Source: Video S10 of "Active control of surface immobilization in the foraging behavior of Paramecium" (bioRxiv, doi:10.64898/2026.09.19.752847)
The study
The authors ask why and how the freshwater ciliate Paramecium tetraurelia (homozygous strain 51) sometimes stops on surfaces, using long-term tracking, drugs, a mutant strain, high-speed imaging, flow measurement and simulation.

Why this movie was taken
It belongs to the high-speed imaging of cilia. The cells were washed into a calcium-potassium solution (4 mM KCl, 1 mM CaCl2, Tris, pH 7, no added sodium) and came to rest on the glass by themselves, without glue. A companion movie shows cells glued with Cell-Tak in the same solution plus sodium. Grey transmitted light, no stain or reporter; inverted microscope, 20x objective. Single panel; the first and last frames show cells in different positions, so the file probably shows more than one cell in turn, but this is not stated. Recorded at 500-700 frames per second; many frames in the file are repeats, and the playback speed is not given. No clock or scale bar is visible in the two frames seen. The cell has an oral groove leading to the mouth, a dorsal side opposite the groove, and a tail.

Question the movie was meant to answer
What are the cilia doing in different regions of a cell resting on a surface?

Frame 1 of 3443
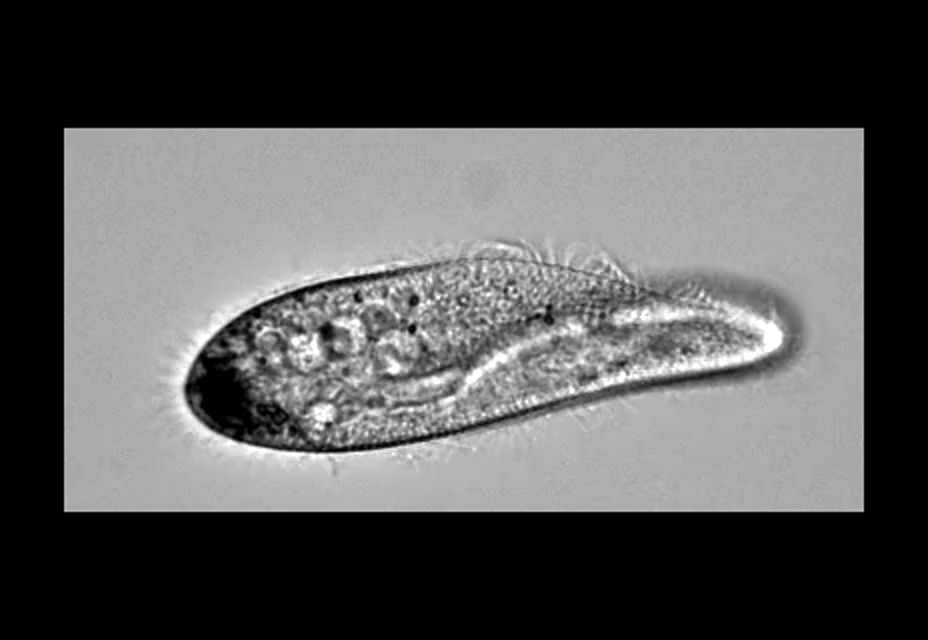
This Paramecium, at rest on the glass, carries several thousand cilia, each powered by dynein sliding the microtubules of its axoneme. In free Paramecium, the body cilia beat in metachronal waves that drive the cell forward in a helix, while oral cilia draw bacteria toward the mouth. From other work, membrane voltage tunes the beat: depolarisation admits calcium through ciliary channels and reverses the stroke, while hyperpolarisation speeds it. Resting without glue, the cell poses the movie's question: whether it quiets all its cilia or only some regions.

The narrower end with the pale groove leading back to mid-cell is probably anterior; the broad opposite end, packed with dark material that is probably crystals, would be the tail. Rounded vacuoles, probably containing food, lie in the posterior half. Along the margin beside the groove, cilia are caught in curved, overlapping arcs, the pattern expected of active, coordinated beating. Around the tail and along much of the opposite, probably dorsal, margin, they instead stand out as fine, straighter hairs. Stilled or weakly moving cilia would look like this, but tail cilia are known to be immobile in Paramecium anyway (PMC9946239), so the tail alone says little about resting. The cell looks regionally divided, with its feeding side active, but one frame cannot prove motion, stillness or attachment.

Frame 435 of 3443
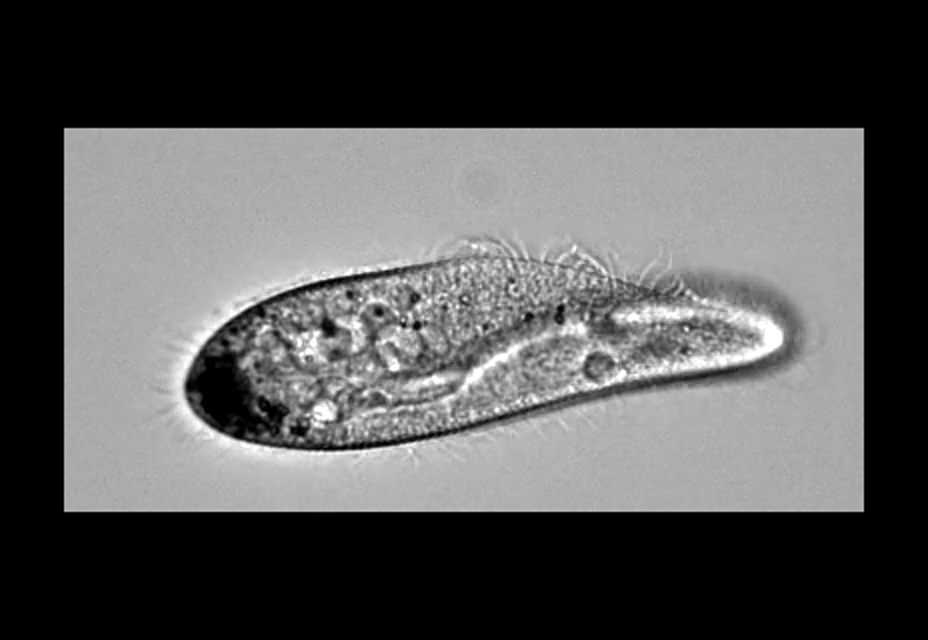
The cell stays put while the cilia beside its oral groove beat in a steady rhythm, which supports the regional division proposed earlier. Their arcs bunch and fan out again and again, from mid-cell forward to the anterior tip, repeating about every 17 file frames. The buccal cavity, the pale channel behind the groove, is active too: its inner contours bend and flatten about every 24 file frames, so its oral cilia probably keep their own beat. Sparse sampling cannot exclude faster true rhythms. Tail cilia change tilt slowly, whereas dorsal cilia shift irregularly between moments; neither joins a clear rhythm. Earlier work describes Paramecium resting on fibres just so, with oral cilia beating strongly and the others quiet or quivering (PMC8208649).

Water balance also continues. Small dark bodies in the anterior half, opposite the groove, give way to a round vacuole that appears quickly, then widens only slowly. It is probably the anterior contractile vacuole filling, which radial canals feed with water that entered by osmosis. Its position supports calling that side dorsal. Dark granules and food vacuoles shift slightly, consistent with slow cytoplasmic streaming, so the cell at rest is not shut down.

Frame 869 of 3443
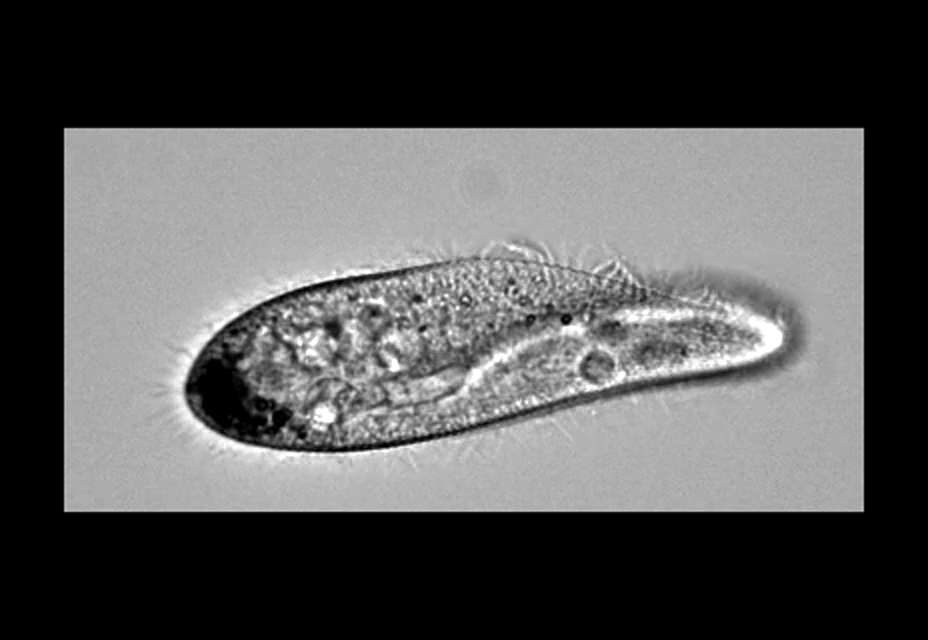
The cell stays in place with only its oral side beating in rhythm, so the regional split holds. Cilia along the groove-side margin keep regrouping into new arcs and fans, as metachronal waves would make them do, with the same repeat as before. The samples are too sparse to give wave direction or a true beat frequency. The buccal cavity also keeps reshaping to its own, different repeat, so oral cilia inside it are probably still beating. Tail cilia tilt slowly and dorsal cilia shift irregularly, which is weak or unorganised movement rather than complete arrest.

The vacuole taken as the anterior contractile vacuole has grown a little, so it is still filling rather than merely holding its size. A second curved outline gradually becomes clearer in the posterior half, at the inner end of the buccal cavity. Because fine contours there flicker as well, membrane or cilia at the gullet's end fit better than a second contractile vacuole, though a small focus change could also sharpen it. Granules drift slightly while the body outline only trembles, which again fits cytoplasmic streaming inside a stationary cell.

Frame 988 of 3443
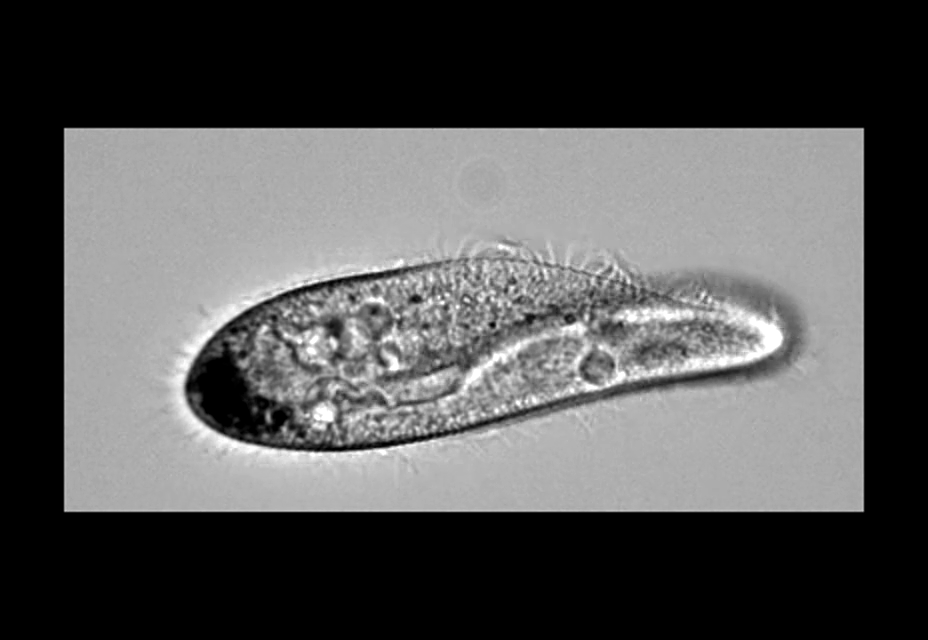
The cell is still driving its feeding apparatus together with the cilia on its groove-side margin. Inside the buccal cavity, dark contours change from one sample to the next: the lumen looks lens-shaped, then a line crosses it obliquely, then it lies along one wall. Beating oral cilia, which in Paramecium line this cavity in dense rows, would produce such rapid, recurring reshaping, though movement of the cavity wall could contribute. No particle can be followed inward, so feeding itself is not shown.

The curved outline at the cavity's inner end becomes a wavy, folded contour, which fits membrane or cilia at the gullet's end, perhaps where a food vacuole forms.

The anterior contractile vacuole keeps nearly its size without expelling its contents. Outside, groove-side cilia still regroup, while tail and dorsal cilia move without a shared rhythm. The body remains in place apart from a tiny, abrupt shift that is larger at the tail than toward the anterior, as if the cell pivots slightly about a more anterior hold; that hold is a guess.

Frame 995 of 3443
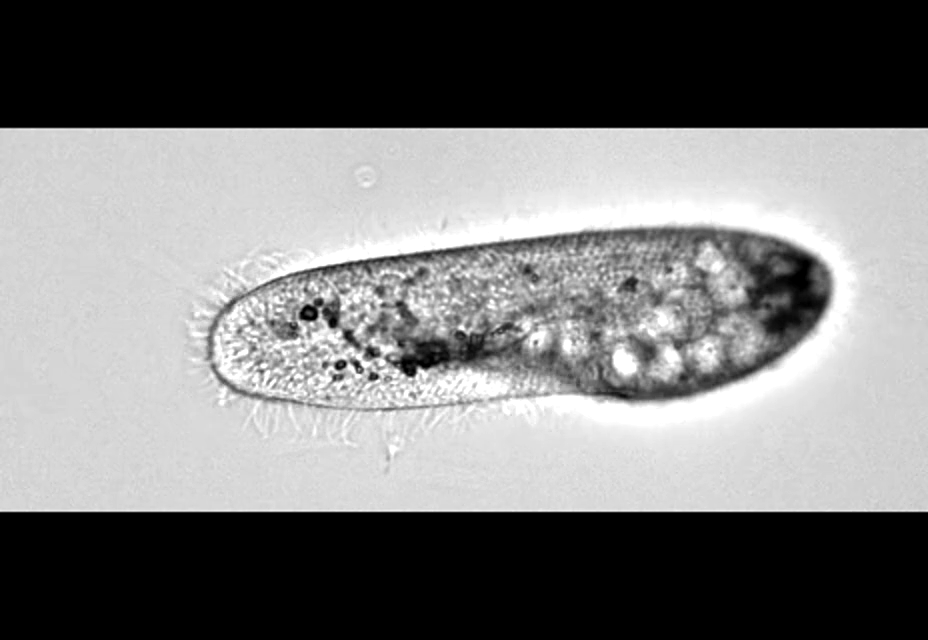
The movie now turns to a second cell, so the change of shape and the loss of the filled vacuole are not responses of the first, whose groove-side cilia were still regrouping when last seen. The first cell's contractile vacuole was never seen to empty.

In this cell, the dark, probably crystalline material again suggests which end is the tail. Numerous rounded, probably food-filled vacuoles occupy the posterior half, implying earlier feeding. A pale wedge and slight notch near mid-cell probably mark the oral region. A fine lattice on the body surface fits the repeating cortical units in which Paramecium cilia are rooted.

Cilia fringe the anterior tip as short hairs, curve over one shoulder and stand out as longer arcs along the groove-side margin. Their activity cannot yet be judged. The few cilia visible posteriorly do not show a quiet zone, because that half is out of focus; the cell may lie tilted on the glass.

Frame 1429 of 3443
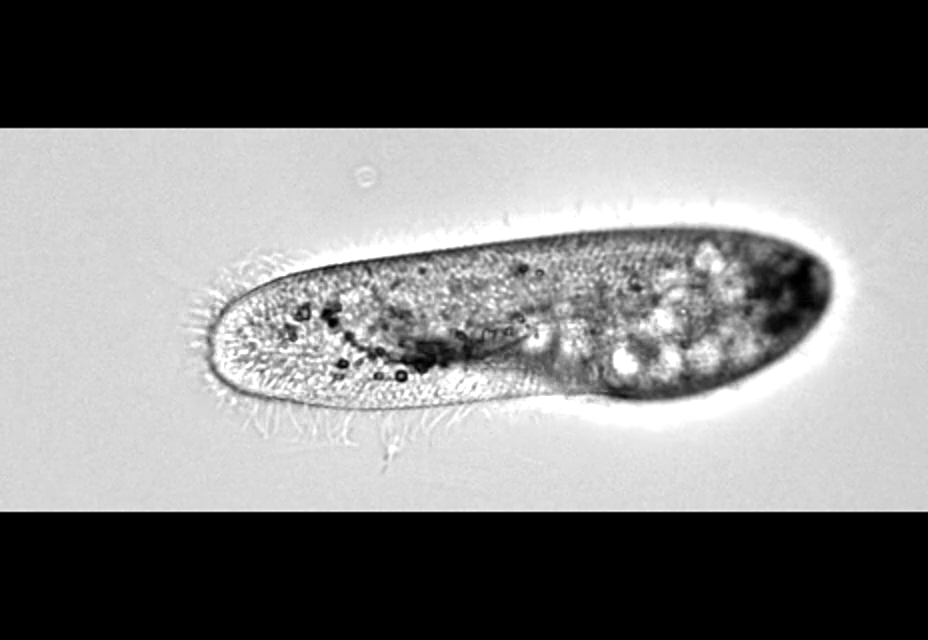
The second cell also stays in place, beating the cilia of its anterior tip and oral groove while those on the flanks behind the tip hold still or bend slowly. At the very tip, cilia flip between a fringe of spread hairs and a band pressed flat along the edge, which is a full stroke. This activity runs in one continuous field back along the groove to the oral notch, repeating about every 27 file frames at this sampling. The shoulder cilia and the long, hooked cilia along the groove-side margin instead keep nearly the same places and shapes, with no clear rhythm of their own. They are candidates for holding the surface, though contact is not shown. A small particle beside the hooked cilia hardly moves, so strong flow there is unlikely unless it is stuck to the glass. The posterior cilia remain too blurred to judge.

Farther in, fine folded contours of the probable buccal cavity change at a different repeat, near 20 file frames, so its oral cilia probably beat independently of the groove.

The cytoplasm stays mobile. One granule slowly separates from the dark cluster by the oral region, another beneath the dorsal surface creeps slightly forward, and others shift differently, which fits slow streaming rather than drift of the whole cell.

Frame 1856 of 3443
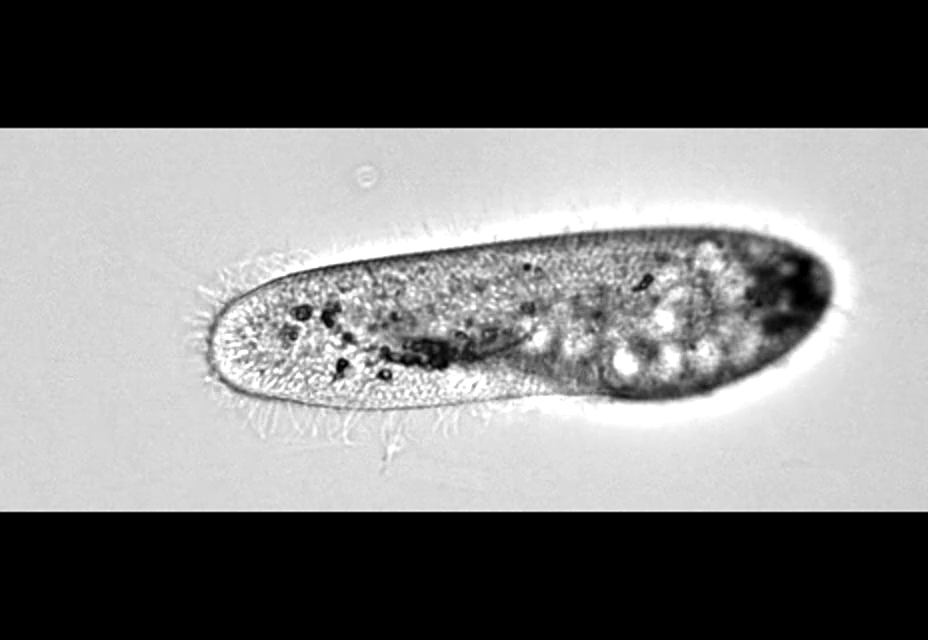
The second cell keeps the same split: its anterior tip and oral groove beat, while the shoulder and hooked groove-side cilia bend only modestly and the particle beside them stays put. The tip fringe still alternates between spread and flattened states, and the surface along the groove to the notch flickers in step at nearly the same repeat as before. The active field is therefore the oral one extended to the anterior pole, rather than the whole anterior. The buccal cavity's folded contour also keeps reshaping to its own repeat, again suggesting moving oral cilia. The edge behind the notch flickers too, but nearby food vacuoles tremble with it, so rocking of the body may explain that.

Inside, the granule that left the dark cluster continues anteriorly until it overlaps a smaller one. The granule beneath the dorsal surface instead creeps slightly backward, opposite to its earlier drift, and a pair near the food vacuoles also shifts posteriorly. These slow, unequal movements within a fixed outline fit cytoplasmic streaming, perhaps with some cytoskeletal transport; overlap alone does not show fusion. No food vacuole is seen to detach.

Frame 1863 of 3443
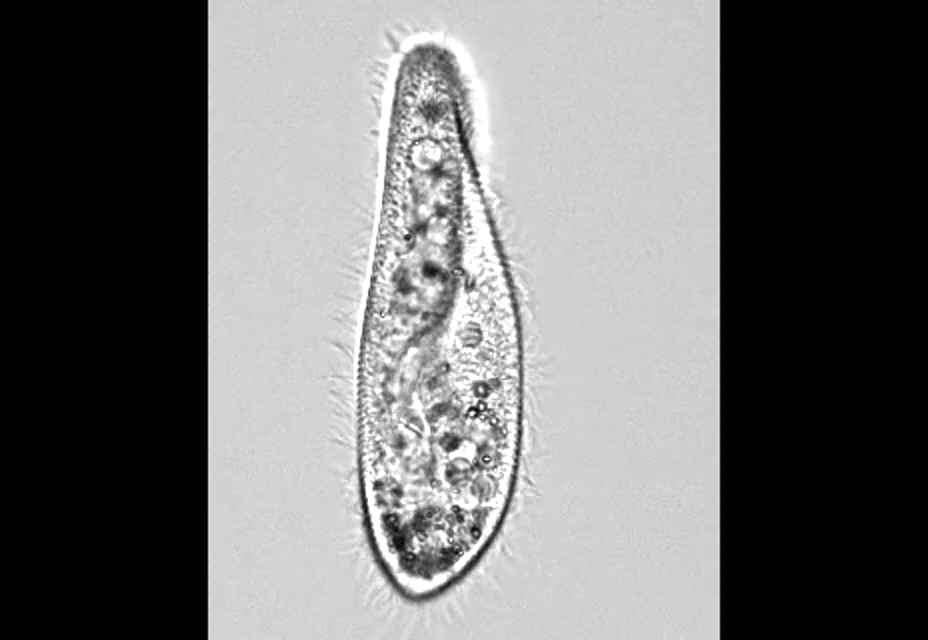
The movie now turns to a third cell, so the new outline, organelles and ciliary pattern are not responses of the second, which was still beating its anterior tip and oral groove. Dark, probably crystalline material again suggests the tail, and the narrower opposite end is probably anterior. A long curved fold leads from the anterior flank toward mid-cell and probably marks the oral groove. Fine bright lines deeper inside could be oral cilia or membrane in the buccal cavity.

Rounded vacuoles, some with textured contents, are probably food vacuoles from earlier feeding. A dark star near the anterior tip resembles radial canals around a contractile vacuole, but it sits unusually far forward, so that is only a guess.

Cilia stand out as short, fairly straight hairs along both flanks and fan around the tail, which is in better focus than in the second cell. This would fit quiet somatic cilia, but their motion cannot yet be judged.

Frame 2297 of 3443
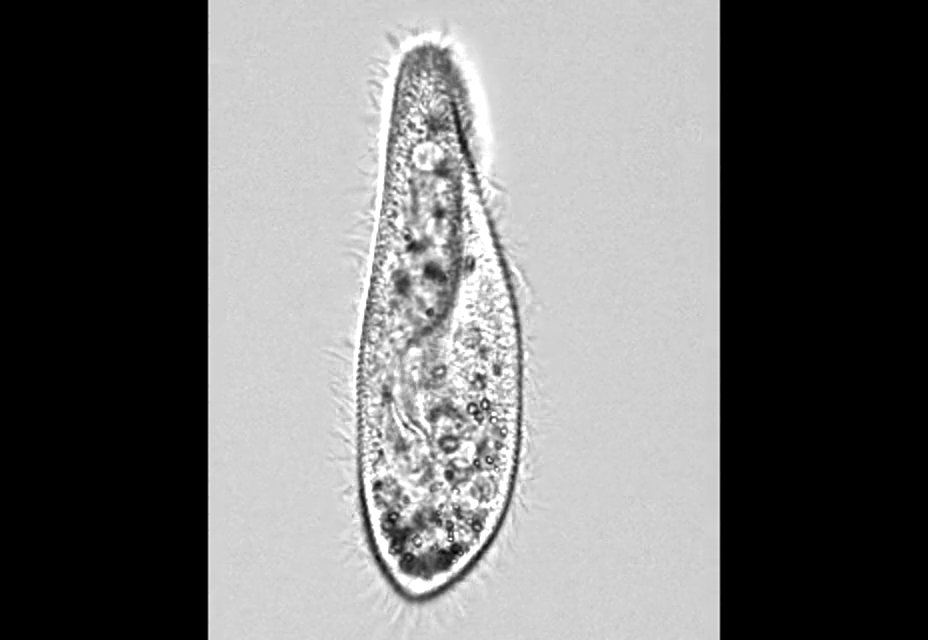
The third cell stays in place while its oral side beats in rhythm and its other cilia move without one. Cilia along the groove-side flank, from the anterior tip back to the oral groove, alternate between spread hairs and long arcs swept against the margin, repeating about every 31 file frames at this sampling. Cilia on the opposite flank are not still: they swing through many angles between samples, but irregularly. Those around the tail shift less and stay mostly extended. My earlier suggestion of quiet somatic cilia therefore becomes one of quivering cilia that have lost a visible common beat, as earlier work describes for resting Paramecium (PMC8208649); sparse sampling could still hide a fast rhythm.

The bright lines in the buccal cavity also bend and realign, at a different repeat near 21 file frames, which favours beating oral cilia over fixed membrane. Beside the groove, a textured round body is crossed at times by fine stripes; cilia beating over it are a likely cause of the stripes.

Granules near the groove, food vacuoles and tail creep gradually throughout, which fits cytoplasmic streaming. The star near the tip fades slightly without clear vacuole filling, leaving its identity open.

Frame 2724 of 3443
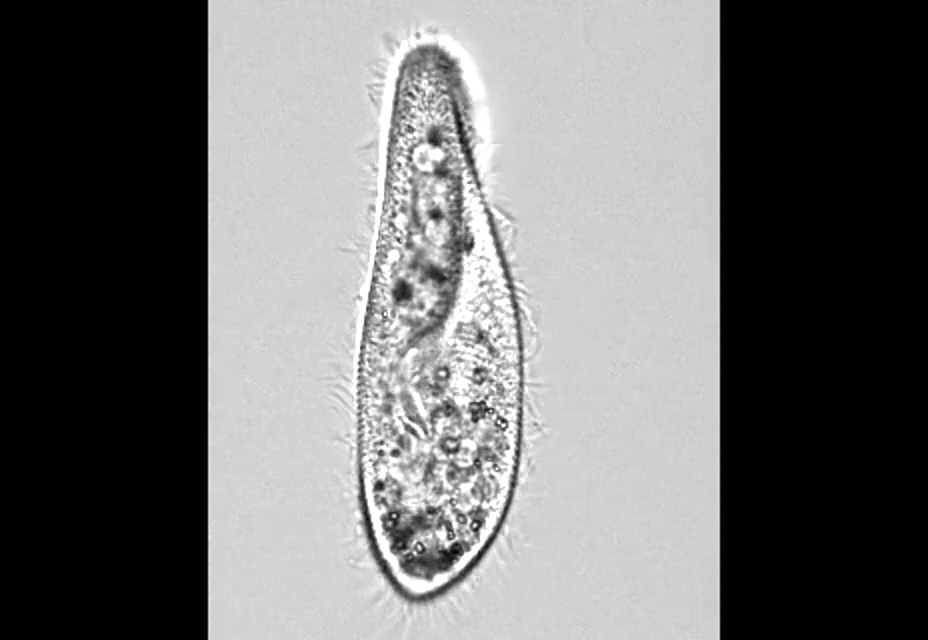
The third cell keeps its oral side beating while it stays put, so the regional split persists. Groove-side cilia alternate between spread hairs and long arcs curled along the margin with nearly the same repeat as before. Cilia on the opposite flank keep swinging irregularly, and those around the tail stay mostly extended, neither sharing that rhythm. In the buccal cavity, bright contours switch repeatedly between wavy strands and a lens-shaped outline, again at their own shorter repeat, as separately paced oral cilia would make them do. Fine parallel stripes beside the groove come and go, which favours coordinated cilia over fixed cortical ridges. No food vacuole is seen forming.

Inside, a dark granule against the groove fold creeps steadily forward, while small ringed granules behind it string out toward the tail. These opposite, slow drifts fit cytoplasmic streaming. A pale, rounded body becomes clearer behind the anterior vacuole, then fades somewhat. It could be a contractile vacuole filling, but a vesicle carried through focus is equally plausible, since no collapse is seen. The star near the tip now looks like a compact dark spot, weakening the radial-canal reading.

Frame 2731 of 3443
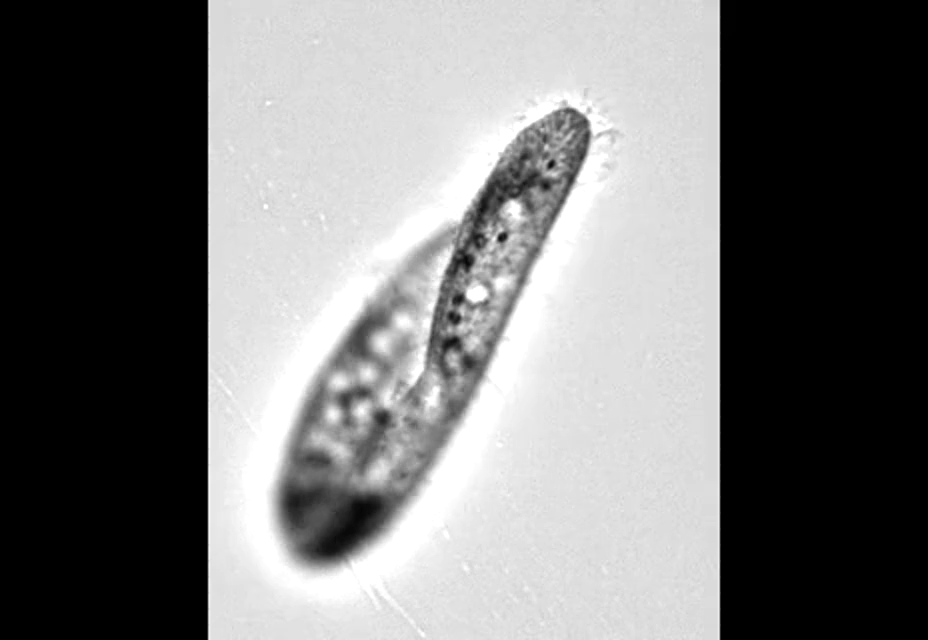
The movie now turns to a fourth cell, so the differences from the third are not a response: that cell was still beating its oral-side cilia when last seen. This one probably rests tilted, anterior end nearest the glass. Its anterior half is sharp, as are fine marks that seem to lie on the glass, while the tail, with its dark and probably crystalline material, is blurred and so probably raised. The straight streaks beyond the tail could be scratches or discharged trichocysts, the cell's defensive needles.

The long fold from the anterior flank to a notch near mid-cell probably marks the oral groove, with the dark band behind it perhaps the buccal cavity. Blurred round bodies in the posterior half are probably food vacuoles. Two bright round bodies lie farther forward; either could be a contractile vacuole.

Cilia are clear only around the anterior tip, as short hairs and small tufts, perhaps touching the surface. Whether they are still cannot yet be judged, and the missing posterior fringe reflects focus rather than absent cilia.

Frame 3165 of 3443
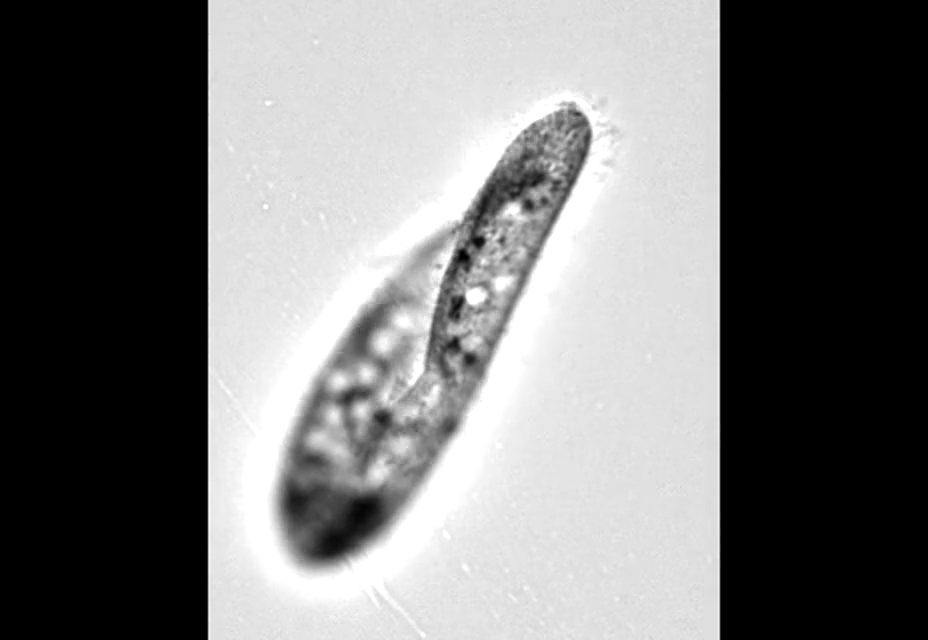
The fourth cell holds its place while the cilia at its anterior tip and along its oral groove beat strongly, and those on the opposite flank just behind the tip stay nearly still. At the tip, a dark bundle of cilia forms on the oral side, sweeps around the end toward the opposite side, disappears and forms again. The fold and notch flicker in one rhythm with it, repeating about every 33 file frames at this sampling. Faint wisps along the oral-side flank come and go as well. By contrast, the tufts on the opposite flank keep their places and curvature, with little movement and no rhythm; they may touch the glass. The active tip makes it unlikely that the whole anterior end is gripped.

Inside, dark granules beside the groove draw into a more elongated cluster, and those near the tip are slowly rearranged, one fading as others darken. Streaming within a fixed outline fits, with some granules passing through focus. The bright round body at mid-length keeps nearly its size, so nothing supports a filling contractile vacuole there; a crystal or storage vesicle is equally possible. The streaks beyond the tail stay fixed, leaving their origin open.

